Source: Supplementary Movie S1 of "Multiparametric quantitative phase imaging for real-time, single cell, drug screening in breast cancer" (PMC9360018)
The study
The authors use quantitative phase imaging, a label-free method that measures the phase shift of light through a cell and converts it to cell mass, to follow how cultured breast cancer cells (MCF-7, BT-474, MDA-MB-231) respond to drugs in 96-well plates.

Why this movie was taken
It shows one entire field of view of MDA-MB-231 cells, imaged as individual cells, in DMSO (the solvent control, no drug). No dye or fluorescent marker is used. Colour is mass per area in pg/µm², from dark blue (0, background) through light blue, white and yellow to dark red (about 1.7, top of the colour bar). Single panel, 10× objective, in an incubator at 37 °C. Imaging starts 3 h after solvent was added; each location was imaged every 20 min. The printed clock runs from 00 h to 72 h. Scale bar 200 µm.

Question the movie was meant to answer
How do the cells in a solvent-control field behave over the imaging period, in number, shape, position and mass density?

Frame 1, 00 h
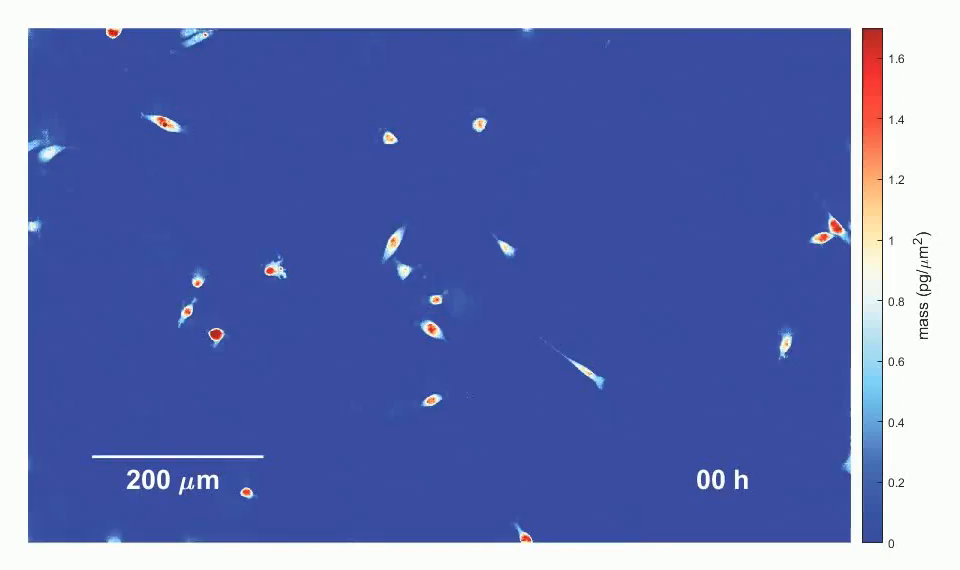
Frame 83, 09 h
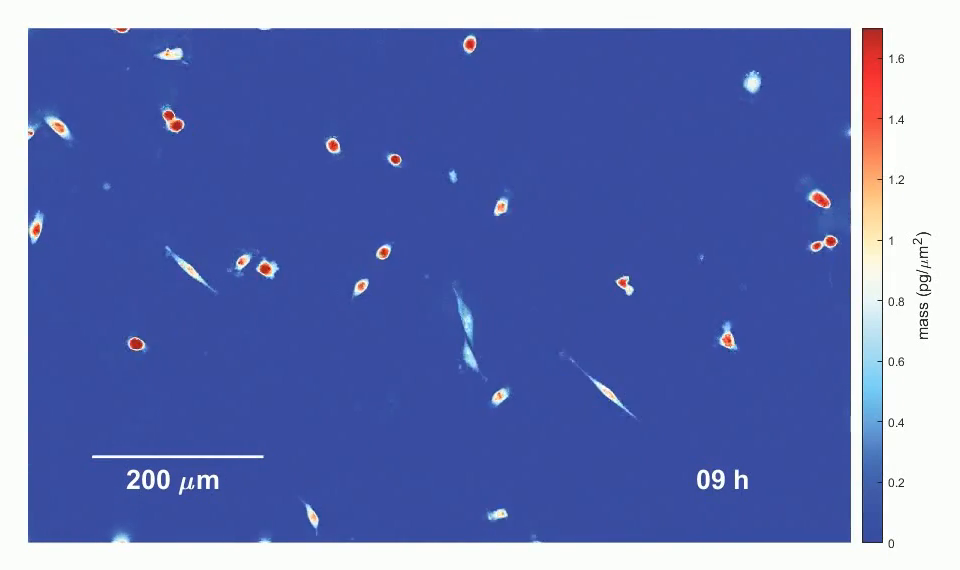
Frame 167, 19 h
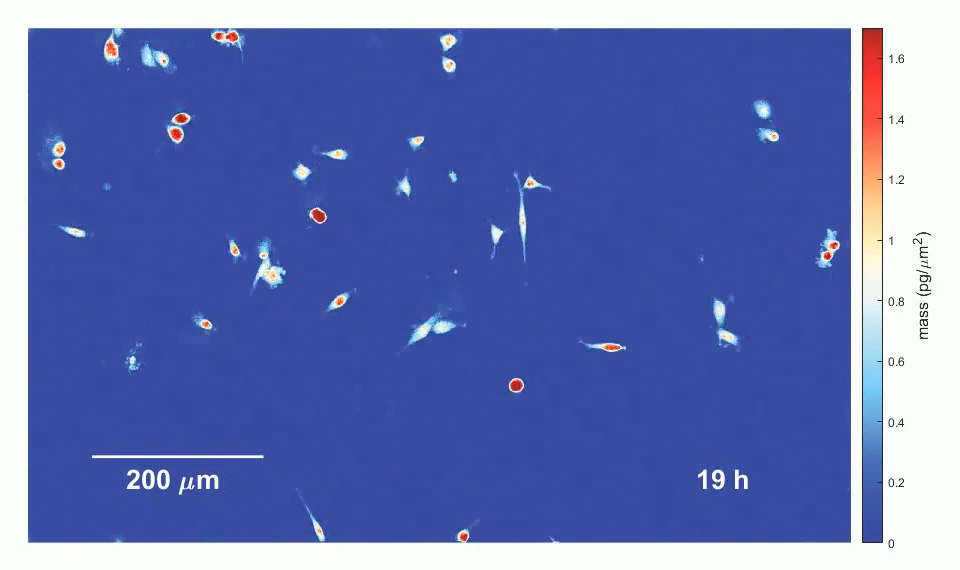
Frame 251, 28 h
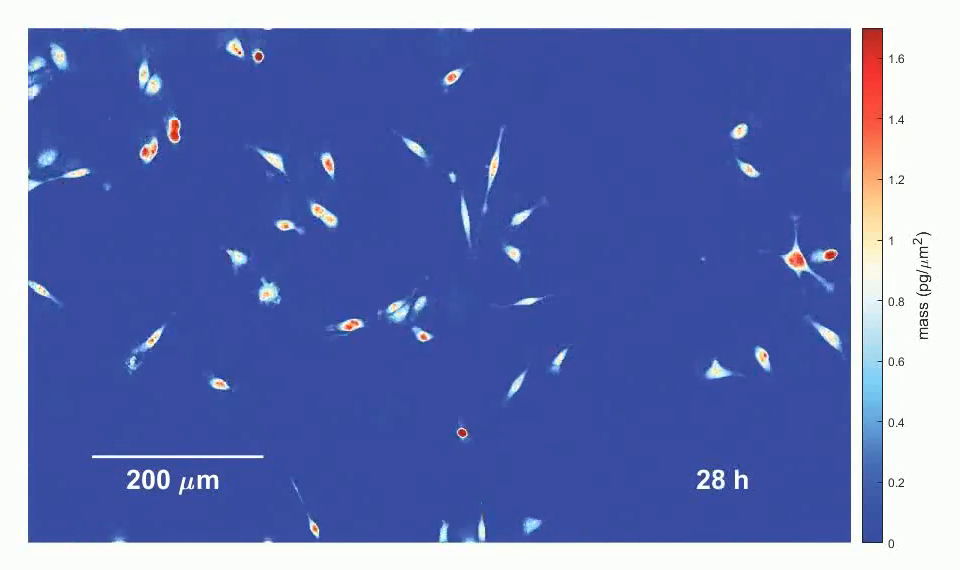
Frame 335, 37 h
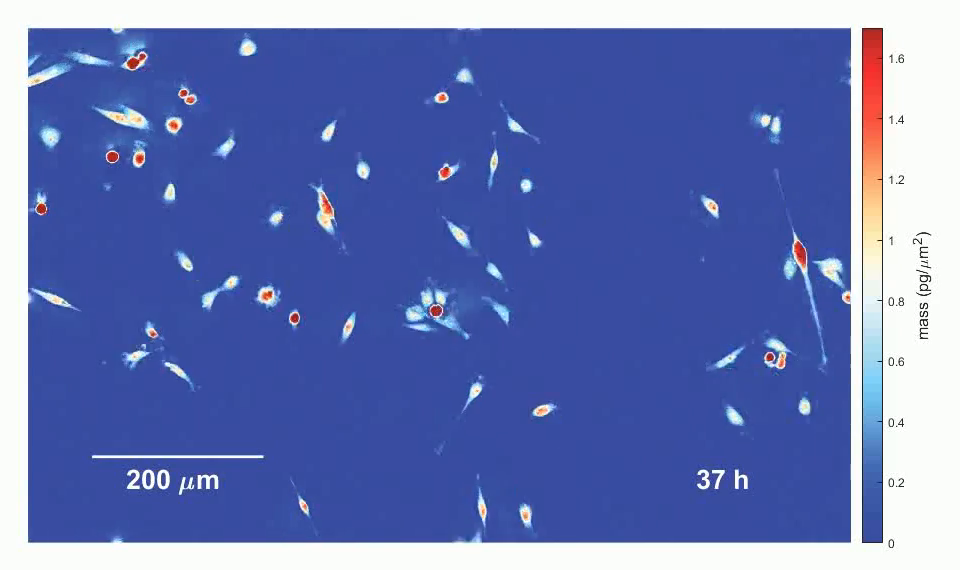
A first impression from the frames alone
Newborn sisters join into one outline for hours and then separate again. Seen: two small dense bodies at 04–05 h lie inside one spindle-like outline at 06–08 h and are two cells by 09 h, with a thin speckled strand near them at about 10 h. A similar sequence follows the pair near 25 h: one two-peaked body at 27–28 h, one long spindle at 29 h, two dense spheres about 55 µm apart at 31 h. The second identity chain is inferred from position. Inference: close apposition is simplest, but an intercellular bridge that stays uncut, with partial furrow reopening, would also produce join-then-part behaviour. Delayed abscission would matter because automated tracking would score it as failed division.

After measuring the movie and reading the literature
Newborn sister cells join, then part hours later
In one movie of untreated breast cancer cells, two sister pairs (and probably a third, all in one family) merged into a single outline for about three to four and a half hours after division and then separated; the movie cannot show whether they fused or only pressed together.

When a cell divides, its two daughters normally crawl apart. The first reader saw two newborn pairs merge into one outline for hours and then separate, and asked whether the final cut had been delayed. No membrane, nuclear or bridge marker exists here, so that question cannot be answered from this movie.

The sequence itself is real in both pairs. The first mother gave two bodies at 4.0 h, one compact body from 5.0 to 8.33 h, and two cells again at 8.67 h. Mass was 380 pg as two, 361-412 pg as one and 440 pg as two. The second pair divided at 24.3 h, shared one outline from 25.3 to 29.7 h and stood about 57 µm apart at 30.7 h, with mass conserved.

Tracking adds one point. The second mother is a daughter of the first pair. The other daughter probably did the same: her offspring formed one body until 29.0 h and then parted, but her track passes through contact with a neighbour, and the automatic scoring missed the event. Of 11 other divisions none showed a smooth hours-long union, with one unclear. The detector misses pairs that rejoin early, so this is one family and a lead, not evidence of inheritance.

The measurements pull both ways. The first pair shows no density cleft in 11 of 11 joined images, as one cell would. Yet its mother and an unrelated neighbour also shared a cleft-free outline before parting, and the second pair's cells met and parted again at 45-47 h without a fresh division between them. The second pair is two-peaked in 9 of 14 joined images, which fits two pressed cells or one cell with two nuclei. Clipping hides the round stage, and the heavier body changes side between joining and parting. I favour close contact, perhaps with a remaining thin bridge (about 70%), over reopening and later splitting (about 25%). The speckled strand at 10 h belongs to one sister and resembles threads elsewhere.

Other movies could not test it. The source paper does not mention it in the text, Figs 1 and 4, or the supplement text examined. The nearest paper opened shows sisters held by a retained bridge parting hours later under traction in re-plated fibroblasts; splitting of binucleate cells is also known. What is left as new is only the possible recurrence within a family. Membrane and nuclear markers with lineages kept would settle it.

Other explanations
1. Furrow reopening or cytoplasmic reconnection, then late splitting (cytofission), about 25%. For: compact single body within about an hour of furrowing, movement as one unit, no cleft in A (11 of 11), abrupt parting. Against: B's two peaks in 9 of 14 (though a binucleate cell could also give two peaks); the same smooth outline arises from non-sisters; in fibroblasts late furrows did not regress (PMC5823655). Not excluded.
2. Thin uncut bridge between otherwise complete cells. A neck is seen at 4.0-4.33 h, when a normal bridge is expected; none is resolved later. Cannot be separated from contact here; counted inside the 70%.
3. Wrong identities, about 5%. Unlikely for A and B (nothing close enough); quite possible for the upper branch.
4. Artefact. Frames are held in threes only. Clipping hides any cleft in the round stage; in A's spindle stage 0-7% of pixels are clipped, so the single outline there is not made by clipping, but the 1.17 µm pixel and 10x objective could hide a thin gap.

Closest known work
Nearest opened: PMC5823655. Fibroblasts held in suspension and re-plated separate hours later by traction on a retained bridge, without furrow regression. It states the ambiguity met here: close nuclei may be two interacting cells or a bi-nucleated cell with an ingressed or regressed membrane, and it cites midbody-independent cytofission after drug block in about 2% of cells per cycle. Same: a sister pair looks like one cell, then parts after hours. Different: forced detachment, normal fibroblasts, molecular markers.
PMC9730121 (passages opened): review; describes cytofission of binucleated cells in several lines, including after an earlier failed cytokinesis.
PMC3741384 (listing only): uncompleted cytokinesis in suspension with midbodies kept between lobes.
Left as possibly new: only the recurrence in mother and daughter in undisturbed MDA-MB-231 cells, in one family. Eight searches in all found no match; this is not an exhaustive search. (Seven of those are the listed calls; two or more searches were on general abscission.)

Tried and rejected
- Density valley as proof of fusion: rejected; a non-sister overlap also gave no valley.
- Speckled strand as a bridge: rejected.
- Family clustering as a statistic: not claimed. The division detector found 13 divisions (A, B and 11 others), needs two resolved daughters, and therefore misses early rejoiners; it missed the upper sister's division. An unbiased count of all divisions was not made.
- Automatic join/part strings: recovered A and B, but failed for the third pair and used wrong summed masses at 34.7, 52.3 and 53.7 h or lost cells at 18.7, 53.3 and 65.3 h; image strips were used instead.
- The 65.3 h division: one-object steps for over an hour, then 121-135 pg of 222 pg, so one sister had probably left; not counted, but uncertain.
- Third generation: B's two cells met again at 45.3-47.0 h and parted by 47.3 h. This shows these cells can merge outlines without a fresh division, which favours contact. A possible division at 44.3 h could not be resolved.

